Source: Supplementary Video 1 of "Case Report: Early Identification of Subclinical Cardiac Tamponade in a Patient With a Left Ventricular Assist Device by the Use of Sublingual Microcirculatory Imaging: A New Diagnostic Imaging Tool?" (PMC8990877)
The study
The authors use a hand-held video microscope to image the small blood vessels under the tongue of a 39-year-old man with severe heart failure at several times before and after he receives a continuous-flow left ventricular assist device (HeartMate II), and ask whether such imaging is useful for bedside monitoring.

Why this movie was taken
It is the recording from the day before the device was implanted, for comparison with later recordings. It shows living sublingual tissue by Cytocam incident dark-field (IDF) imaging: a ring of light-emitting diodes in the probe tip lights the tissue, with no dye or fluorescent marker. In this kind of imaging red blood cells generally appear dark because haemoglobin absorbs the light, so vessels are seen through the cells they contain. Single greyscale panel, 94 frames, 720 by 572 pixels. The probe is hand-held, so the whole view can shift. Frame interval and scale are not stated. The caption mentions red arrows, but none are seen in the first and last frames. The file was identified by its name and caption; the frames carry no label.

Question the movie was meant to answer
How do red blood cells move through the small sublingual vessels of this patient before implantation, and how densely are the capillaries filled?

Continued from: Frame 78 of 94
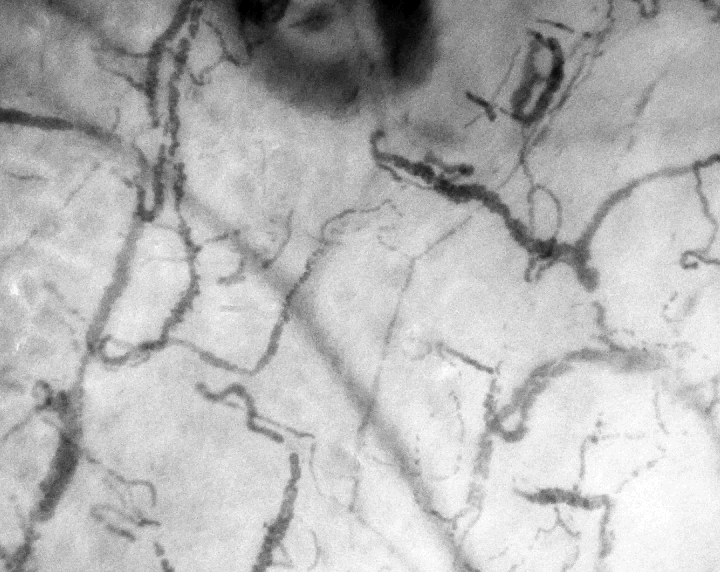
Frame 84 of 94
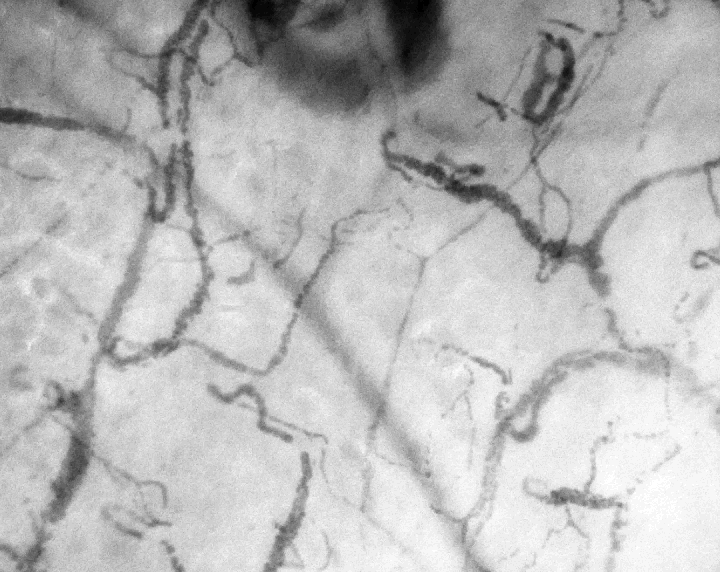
The column below the central junction is still advancing toward the arch and coming apart as it goes. The clump has lost its rounded end and become a looser, ragged column, the gap beneath it has moved a little further from the junction, and the fragments ahead have joined into a thin file reaching the arch. Clump, gap and file moving the same way favour slow passage into the arch, although the arch's far side has also sharpened, so focus may exaggerate the refilling. Across the link's earlier retreat and this advance, the net delivery has been small.

Meanwhile, the joining capillary's broad train has thinned progressively down the straight limb, its thicker part retreating toward the lower bend. This again fits flow away from the upper venule, with sparser, beaded cells following. The vessel meeting the arch has opened a gap just before its hooked end, so cells are leaving that segment faster than they are replaced.

The ragged venule's upper columns have also parted at a gap as their cells stream on. By contrast, the winding vessel's break remains, about twice as long relative to its opening length as its column is stalled. Flow is therefore still uneven and intermittent.

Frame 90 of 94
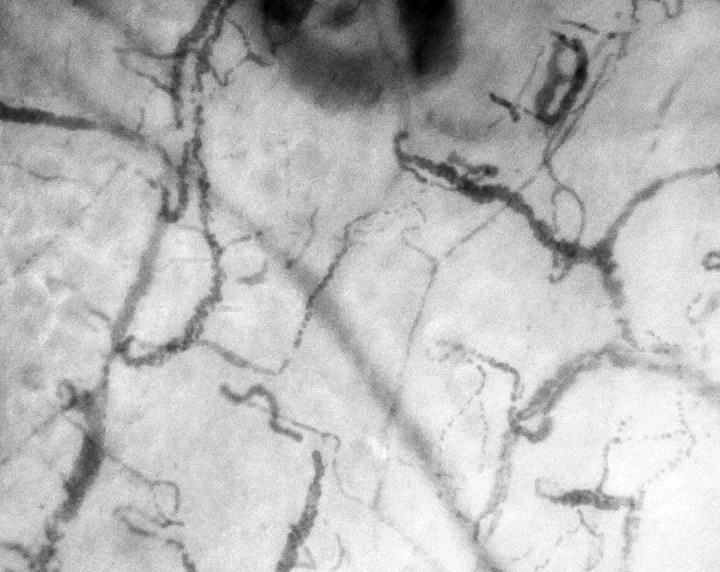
A plasma gap is travelling through the joining capillary with red cells on both sides of it, giving the clearest sign yet of flow away from the upper venule and toward the ragged venule. The broad train broke just beyond the long vessel's crossing. Its rear then withdrew step by step almost to the lower bend, while the file behind advanced as separate beads into the straight limb. Both edges moved the same way without reversing, which a focus change would not readily produce. Flow here is therefore slow but sustained, with haematocrit arriving in pulses.

The vessel meeting the arch has closed the gap past its hooked end, and beaded files stand out in the loop beneath it, so cells are probably re-entering these paths, although refocusing may help reveal the loop. The ragged venule has rejoined one upper column but keeps a gap in the other. The winding vessel's break persists, so local perfusion remains uneven.

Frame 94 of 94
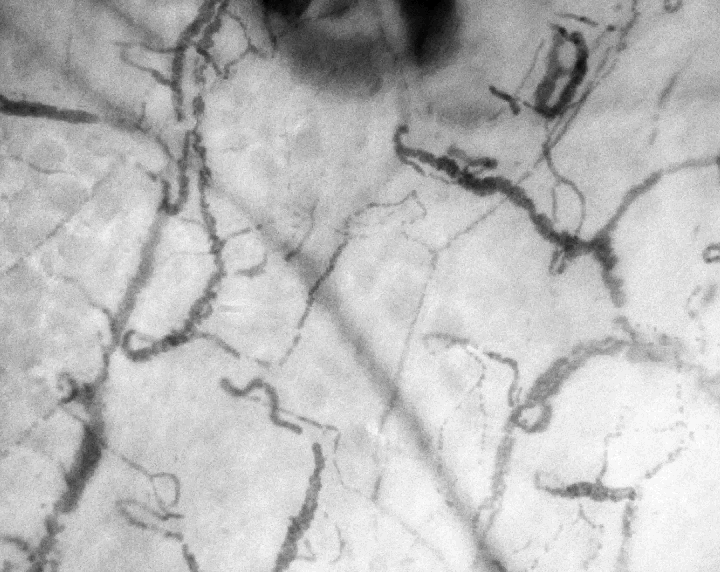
A train of red cells shows one of the joining capillary's two supply routes. Starting as a line from the bend of the refilled fine capillary, it passed through the small loop beside the upper venule. Its rear left the bend first and withdrew around the loop, while its front extended in dashes and then as a nearly continuous file into the joining capillary. Earlier trains reached the same capillary by the direct inlet beside the upper venule, so supply alternates between the two. The upper venule itself has barely moved and may only neighbour that inlet. Downstream, beads have moved further into the plasma gap as the old train's rear recedes toward the ragged venule, supporting that direction.

The column below the central junction has advanced again toward the arch, its gap now nearer the arch than at any earlier time, while the winding vessel's stalled break has widened to about two column widths. Before implantation, then, this bed carries slow, patchy flow: open capillaries fill intermittently, several collecting venules drain at changing speed, and a few wide segments hardly move or move to and fro. Low driving pressure and venous congestion probably contribute, but cannot be separated here, and absolute velocity and capillary density remain unmeasured.

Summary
Arterioles feed sublingual capillaries, and venules drain them. The pressure difference drives red cells through, and cells divide unevenly at branches. Only their haemoglobin is visible, so an apparently empty segment may still carry plasma.

Cells travelled through fine vessels in short trains while most wider columns slid slowly in fixed directions. The vessel meeting the arch emptied into it, the far arm ran toward the central junction, and the short lower venule ran down its descending limb. The ragged venule moved away from the joining capillary's entry at about one column width per 12 frames, almost paused at frames 45–52, then ran at least three times faster. The arch also roughly doubled its pace after frame 56. The joining capillary always flowed toward the ragged venule, fed alternately by a direct inlet beside the upper venule (frames 61–69) and by a side branch and loop from the refilled capillary (frames 30–50, 71–80 and 91–94). The knotted coil drained into the far arm. The link below the central junction moved to and fro: toward the junction by frame 69, then toward the arch. The winding vessel stayed stalled while its break lengthened.

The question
Partly answered. Red cells move slowly and intermittently in capillaries, alternating with plasma. Wider vessels range from steady drainage (arch, far arm, ragged venule) to near stasis (upper venule, winding vessel). Frames 31–52, 59–69 and 84–94 show capillary direction best, because both edges of a gap or train shift along one path, which refocusing would not readily produce. Capillary filling is sparse and variable: frames 24, 33 and 59 show one path nearly empty, filled, then broken again, so one frame underestimates the open capillaries.

Absolute velocity and density cannot be given without frame interval and scale. This recording alone cannot show that heart failure causes the pattern, or that the device changes it.

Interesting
First, supply alternates between capillaries, clearest in the joining capillary's two inlets. Uneven cell partition at branches, or small tone changes, could produce these pulses without any change in the heart's output. I am confident of the alternation, but not its cause. Timed space-time plots of both inlets, with a pulse trace, could test whether one fills as the other empties.

Second, flow in the ragged venule paused and then surged as the probe began to move faster. Probe pressure can hold up thin-walled venules (PMC4748457), so part of the slowness may come from the examination; a pulse or breathing effect, or a change in outflow, is also possible. I am confident of the surge and unsure of its cause. Repeating with recorded probe force and venous pressure would help. The columns' coarse texture does not settle their speed: the day-after recording is just as grainy in single frames although its pattern changes more between frames. Aggregation therefore remains possible, but unproven.

Third, the winding vessel's columns hardly move, yet its break grows from about one column width to two, mostly after frame 52. A plasma-filled stall fits this better than a fixed narrowing; a lodged white cell, two separate vessels or a dip out of focus remain possible. My confidence is low. Focusing through depth, then returning later, would distinguish several of these.

